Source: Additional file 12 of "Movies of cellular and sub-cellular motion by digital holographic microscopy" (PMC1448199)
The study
The authors build an off-axis digital holographic microscope (532 nm pulsed laser, transmission), record holograms of living microbes and cells on a camera, and compute amplitude and phase images from them, with the focus set numerically afterwards.

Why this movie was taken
It is one of five versions (hologram, amplitude, phase, unwrapped phase, 3D profile) of a time-lapse of living mouse-embryo fibroblasts (3T3), made to try the method on slow cell behaviour. No stain, genetic marker or treatment is described. This version is the unwrapped phase: grey level reports the phase delay of light through the sample, related to optical thickness, after software removal of 2π jumps. It is not fluorescence; which grey direction means thicker is not stated. Single panel, image area 170 × 170 µm, 464 × 464 pixels, 4 selected frames; the real interval is not given. The first and last frames supplied look black, possibly a decoding problem.

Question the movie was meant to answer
Can unwrapped phase images follow living fibroblasts over time, and what, if anything, changes in their position, shape or optical thickness between frames?

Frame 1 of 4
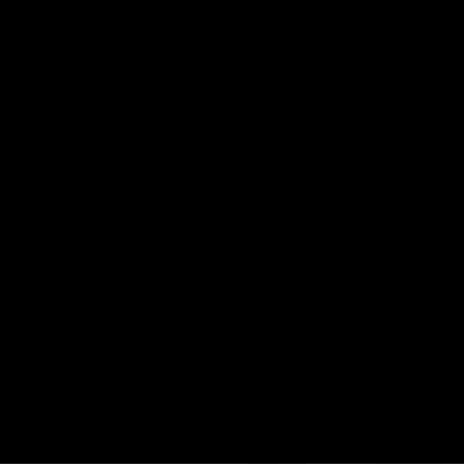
The system is a culture of living 3T3 mouse-embryo fibroblasts, unlabelled cells that normally live attached to a surface. In such cells, actin polymerisation pushes out a thin lamellipodium, integrin adhesions grip the substrate, and myosin II pulls on actin bundles to draw the body and tail forward. A spread fibroblast is usually thickest around the nucleus and thin at its edge. Because proteins and other solutes give cytoplasm a higher refractive index than medium, the phase delay at each point follows cell height times the index difference, in effect the dry mass above that point (PMC7463699). Unwrapped phase could therefore follow crawling, spreading, retraction or rounding as cell material is redistributed. It cannot by itself separate height from concentration, and swelling that only makes a cell taller should leave the delay almost unchanged.

In this frame the fibroblasts cannot be read. Only a strip about 0.4 µm wide along one border of the field carries signal, far too narrow to hold a cell outline, nucleus or lamellipodium, so the missing field is probably a decoding failure and cannot serve as a baseline. The companion 3D version of the same series, presumably the same moments, is readable and shows what should be here: roughly a dozen spindle-shaped and branched cells, many touching, with bodies mostly about 0.4–0.7 µm in optical thickness and thinner processes, on bare substrate reading about 0.1–0.2 µm. One cell near a border reads almost as low as bare substrate inside a thicker rim with an abrupt step, which is probably a phase-unwrapping error and not a hollow cell.

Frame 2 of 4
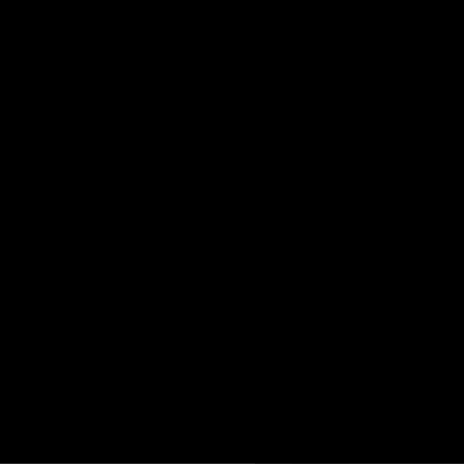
The fibroblasts remain unreadable here: no cell body, nucleus or spreading edge has been decoded, so the frame itself gives no evidence that any cell moved, changed shape or gained or lost optical thickness. The surviving border strip changes in both directions, brightening along about 63% of its length and dimming along the rest. It does so in long flat stretches separated by abrupt steps, a pattern more like coding blocks than cytoplasm thickening or a lamellipodium withdrawing. Being so narrow, the strip could not show a cell outline even if a cell lay there.

This missing signal does not mean the cells were still. In the companion 3D version, presumably over the same interval, one spindle-shaped fibroblast carries its thick body about 7 µm along its own axis toward a thin process, with both front and rear shifting the same way, while a speck on the substrate stays within about 2 µm. That is what a crawling cell does when its body follows a protrusion, probably by actin-driven extension ahead and myosin II pulling behind, although neither molecule is reported. A thin thread ahead of it can now be traced to the field border. The neighbour that read as hollow now reads about 0.9 µm; a jump that large and sharply bounded is more likely corrected unwrapping than sudden thickening.

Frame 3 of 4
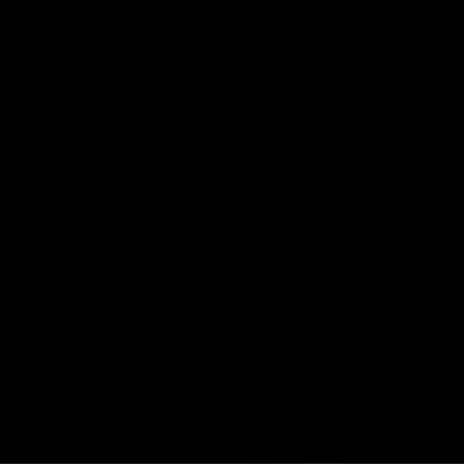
The fibroblasts still cannot be seen in this file, so this interval gives no direct evidence of crawling, spreading, rounding or any change in optical thickness. The border strip has now dimmed along about three quarters of its length, but the stretch that dimmed most in the previous interval has brightened, and the stretch that brightened most has fallen below its starting level. Opposite reversals in neighbouring flat blocks do not fit a steady thinning, swelling or retraction of cytoplasm and again point to the decoding.

The companion 3D version shows how a moving cell does redistribute its phase delay. The same spindle-shaped fibroblast moves its thick body a further 5 µm or so toward its leading process: optical thickness rises at the front and falls at the rear, as expected when the body advances and the tail is drawn in. Most other cells keep their places and their contacts with neighbours, so cells in one culture differ in whether they travel. Small apparent thickening of several cells is not safe to read as growth or rounding, because bare substrate near the borders rises by a few hundredths of a micrometre as well.

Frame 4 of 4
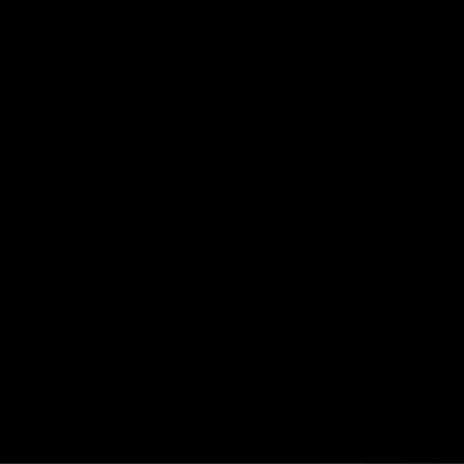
The fibroblasts stay unreadable to the end of this file, so the last interval again gives no direct evidence that any cell crawled, spread, rounded or changed optical thickness. The border strip brightens along nearly its whole length, by similar steps within each flat block. Its up-and-down course over the series differs from block to block, so this should not be taken as cells recovering or re-spreading.

In the companion 3D version the spindle-shaped fibroblast almost stops, its body moving only about 1 µm, within the scatter of the fixed speck. It keeps its shape and stays joined to its neighbour. A pause after an advance is ordinary for fibroblasts, whose protrusion, adhesion and rear retraction need not run in step, but an unknown or uneven frame interval could also make the step look small. The supplied frames leave the question open because the measurement is missing, not because the cells were absent, still or dead; the companion shows that cells were spread and that at least one relocated without rounding up.

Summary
Fibroblasts such as 3T3 cells crawl when actin polymerisation extends a thin lamellipodium, integrin adhesions anchor it, and myosin II contraction draws the body and tail forward. Their solute-rich cytoplasm delays light more than medium does, and the delay is proportional to dry mass (PMC7463699), so unwrapped phase should be high over the nuclear region and low at the spread edge. In this file no cell can be seen in frames 1 to 4: only a strip about 0.4 µm wide at one border carries signal. It changes in abrupt blocks, some brightening while others dim between frames 1 and 2, largely reversing by frame 3, and nearly all brightening by frame 4, which probably reflects faulty decoding. The companion 3D version, presumably of the same four moments, shows roughly a dozen spindle-shaped and branched fibroblasts. One of them carries its thick body about 13 µm toward its thin leading process, by about 7, then 5, then 1 µm, while most neighbours stay roughly in place. No real times or speeds can be given because the frame interval is unknown.

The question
This file by itself does not answer the question: no frame shows an identifiable fibroblast, so there is no position, shape or optical thickness to compare, and the changes along the border strip are not evidence of thinning, retraction or re-spreading. The companion 3D version does suggest an answer. Unwrapped phase can follow living fibroblasts between frames, and what changes most clearly is position: in one cell optical thickness falls at the rear and rises at the front, while the cell stays elongated, as expected of crawling and not of rounding. A fixed speck stays within about 2 µm, so drift of the field does not explain it. Changes in absolute thickness are less secure, because bare substrate near the borders also rises by a few hundredths of a micrometre, and one cell jumps from about 0.1 to 0.9 µm between the first two frames with sharp edges, most likely an unwrapping error.

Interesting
The following observations come from the companion 3D version, not from the readable content of this file.

One fibroblast travels while cells nearby hardly move. The travelling cell already has a thin process ahead of its body, and its body advances along that line. It may be polarised, with Rac-driven protrusion ahead and RhoA- and myosin-driven retraction behind, while neighbours with several processes or contacts are held by competing pulls. Cell contact could also hold the neighbours back, yet the travelling cell stays joined to one of them. Labelling myosin II and adhesions while following phase, or comparing isolated with touching cells, could separate these.

The same cell moves by shrinking steps. It may have reached a new resting position, or the frames may not be evenly spaced; a dated series would tell.

A useful follow-up would be to integrate phase over each whole cell after subtracting the rising background and repairing unwrapping errors. This integral tracks dry mass, so it should stay nearly constant while the cell moves, spreads or exchanges water, and rise with growth. Swelling that makes a cell taller dilutes the cytoplasm at the same time, so phase at one point should hardly change unless the cell also widens. This is a proposal, not something seen here.

